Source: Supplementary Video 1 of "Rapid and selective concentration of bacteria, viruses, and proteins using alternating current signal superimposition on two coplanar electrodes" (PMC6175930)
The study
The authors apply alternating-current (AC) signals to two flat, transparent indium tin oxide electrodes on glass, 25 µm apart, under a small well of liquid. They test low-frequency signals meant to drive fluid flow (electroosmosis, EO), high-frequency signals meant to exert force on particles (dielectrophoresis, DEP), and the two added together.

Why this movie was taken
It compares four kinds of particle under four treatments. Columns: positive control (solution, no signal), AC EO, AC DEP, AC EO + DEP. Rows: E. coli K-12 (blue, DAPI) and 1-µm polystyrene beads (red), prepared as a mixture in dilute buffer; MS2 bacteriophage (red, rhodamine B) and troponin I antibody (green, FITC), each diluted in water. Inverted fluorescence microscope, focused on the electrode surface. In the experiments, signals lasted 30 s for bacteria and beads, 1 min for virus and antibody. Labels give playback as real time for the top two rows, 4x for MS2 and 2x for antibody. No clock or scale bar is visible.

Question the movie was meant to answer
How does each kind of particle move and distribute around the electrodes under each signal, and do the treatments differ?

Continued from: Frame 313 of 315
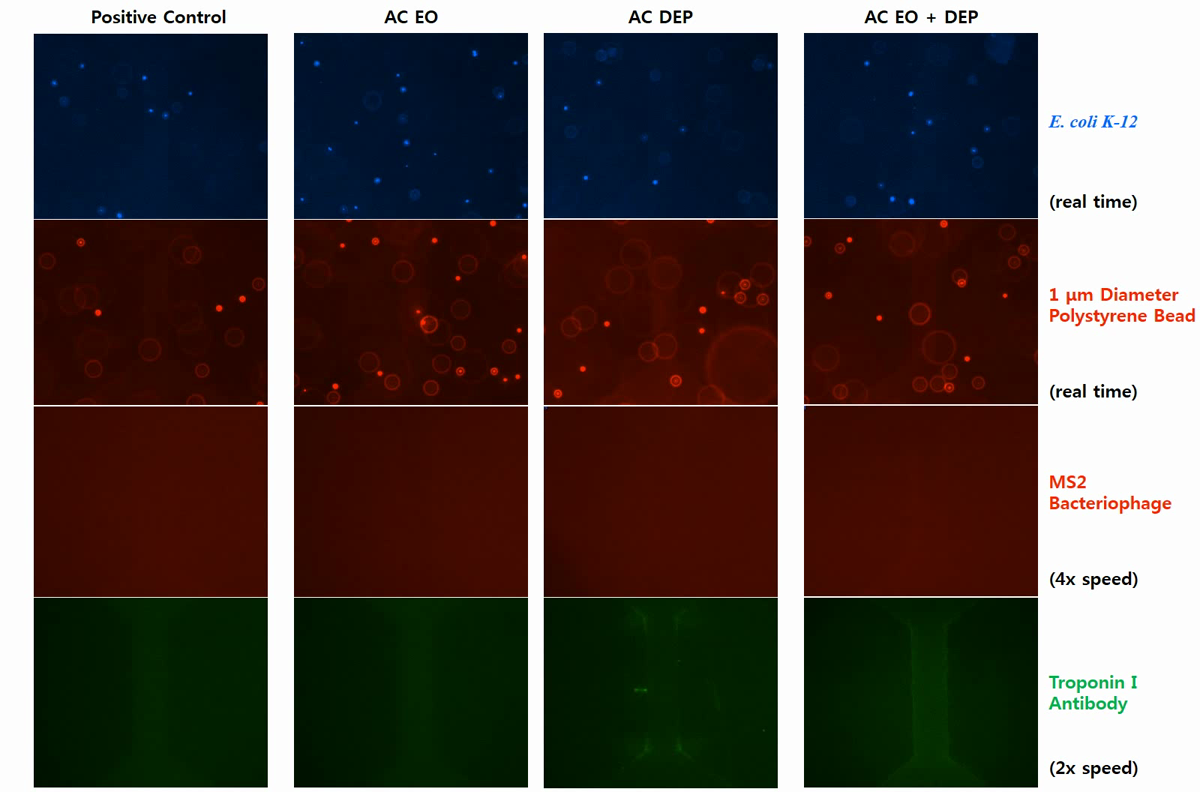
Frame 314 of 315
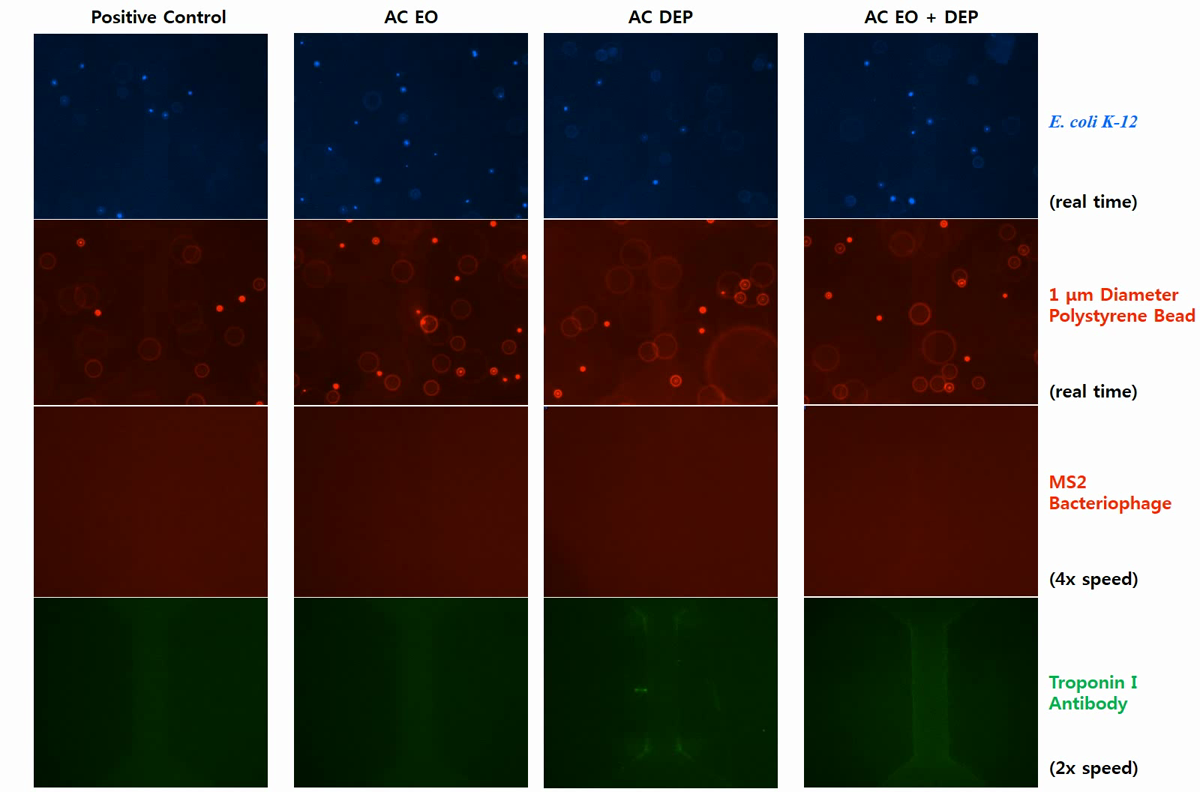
No new transport, capture or release is resolvable in this single-frame step. E. coli and beads keep essentially the same positions and focus in all four treatments. Beads remain round spots or rings rather than streaks, so the replayed clips are probably still in their pre-signal stretch. A micrometre-scale particle in still liquid diffuses very little in so short a time, whereas earlier beads near the gap edges moved visibly from one frame to the next once flow was on. That contrast supports reading the streaks as driven flow.

MS2 stays an even haze in every treatment. Antibody still fills and outlines the gap under EO + DEP without measurable further gain, so its renewed rise is too slow to show in one step. Under DEP alone, the antibody clump and the signal at the flared corners persist, consistent with continued holding, though sticking to the surface would look the same.

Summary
Electroosmotic flow delivers particles and dielectrophoresis holds some of them at the electrode edges. With no visible clock, I give times as frames. Under EO + DEP, antibody began outlining the gap edges by frame 44; edge contrast roughly tripled by frame 124 and then levelled off apart from clumps. MS2 lines appeared by frame 84 and were still strengthening at the end of the clip. *E. coli* and beads responded abruptly near frame 104. Beads showed the circulation: they descended over the gap, shot outward near the surface, slowed and defocused, probably rising. The authors' own simulation (Supplementary Video 2) predicts the same downward and outward flow.

From frames 104 to 285 under EO + DEP, *E. coli* filled both edges and the flares, one flare from the start, while beads passed through. EO alone carried cells in and swept them out. DEP alone drew in cells one at a time from about frame 115, ending with six on the straight edges and about three on the flares, probably because little fresh liquid reached the trap. The control showed no directed gathering. Abrupt resets between frames 281 and 309 return to the opening images and are clip restarts, so later frames are not replicates.

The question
The movie answers clearly for *E. coli*: the treatments differ, with roughly thirty resolvable spots on the edges and flares under EO + DEP, about nine cells under DEP from a similar start, and no lines under EO or control (frame 282 against 1). Beads circulate under EO and EO + DEP, drift weakly under DEP, and line no edge. Antibody lines the edges only under EO + DEP; under DEP it gathers weakly at the four flared corners. MS2 lines form earlier and sharper under EO + DEP, with the brighter edge about 1.6 times the DEP peak at frame 282, but the total excess along the gap is then similar, so flow's benefit is mainly in speed and sharpness. EO alone leaves a faint MS2 outline late on. Work on another phage found that the virus trap reaches only a few micrometres and needs convective delivery (PMC4327063). Overall the answer is partial: each condition shows one recording, starting distributions differ, and virus and antibody are seen only as bulk fluorescence.

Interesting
1. *E. coli* and beads of similar size, from one mixture, separate under the same signals. Cell interior and membrane probably set the attraction; the simulation has DEP pushing beads away from the gap and drawing cells in. I am confident of the separation, less of the cause, and DAPI does not show whether membranes are intact. Test: compare live, heat-killed and permeabilised cells across frequencies and buffer conductivities, with a viability dye.

2. Trapped *E. coli* crowd into nearly continuous stretches. Held cells may distort the field and recruit neighbours, or simply share a strong-field zone. Confidence is low. Test: map arrival sites against a random-filling model, then switch the signal off to see whether cells disperse or adhere.

3. Adding flow changes antibody capture more than capture of the larger MS2: antibody goes from corners only to full edge lines, whereas MS2 lines form under DEP alone. Bright antibody clumps also appear at edges under EO + DEP and DEP. Aggregates may account for some capture, or labelling and adsorption may differ; one bead that stuck beside the gap under EO alone shows that adhesion can mimic trapping. Confidence is moderate for the pattern, low for the explanation. Test: size the suspensions by light scattering, filter out aggregates, calibrate fluorescence, and check release and antigen binding after switch-off.

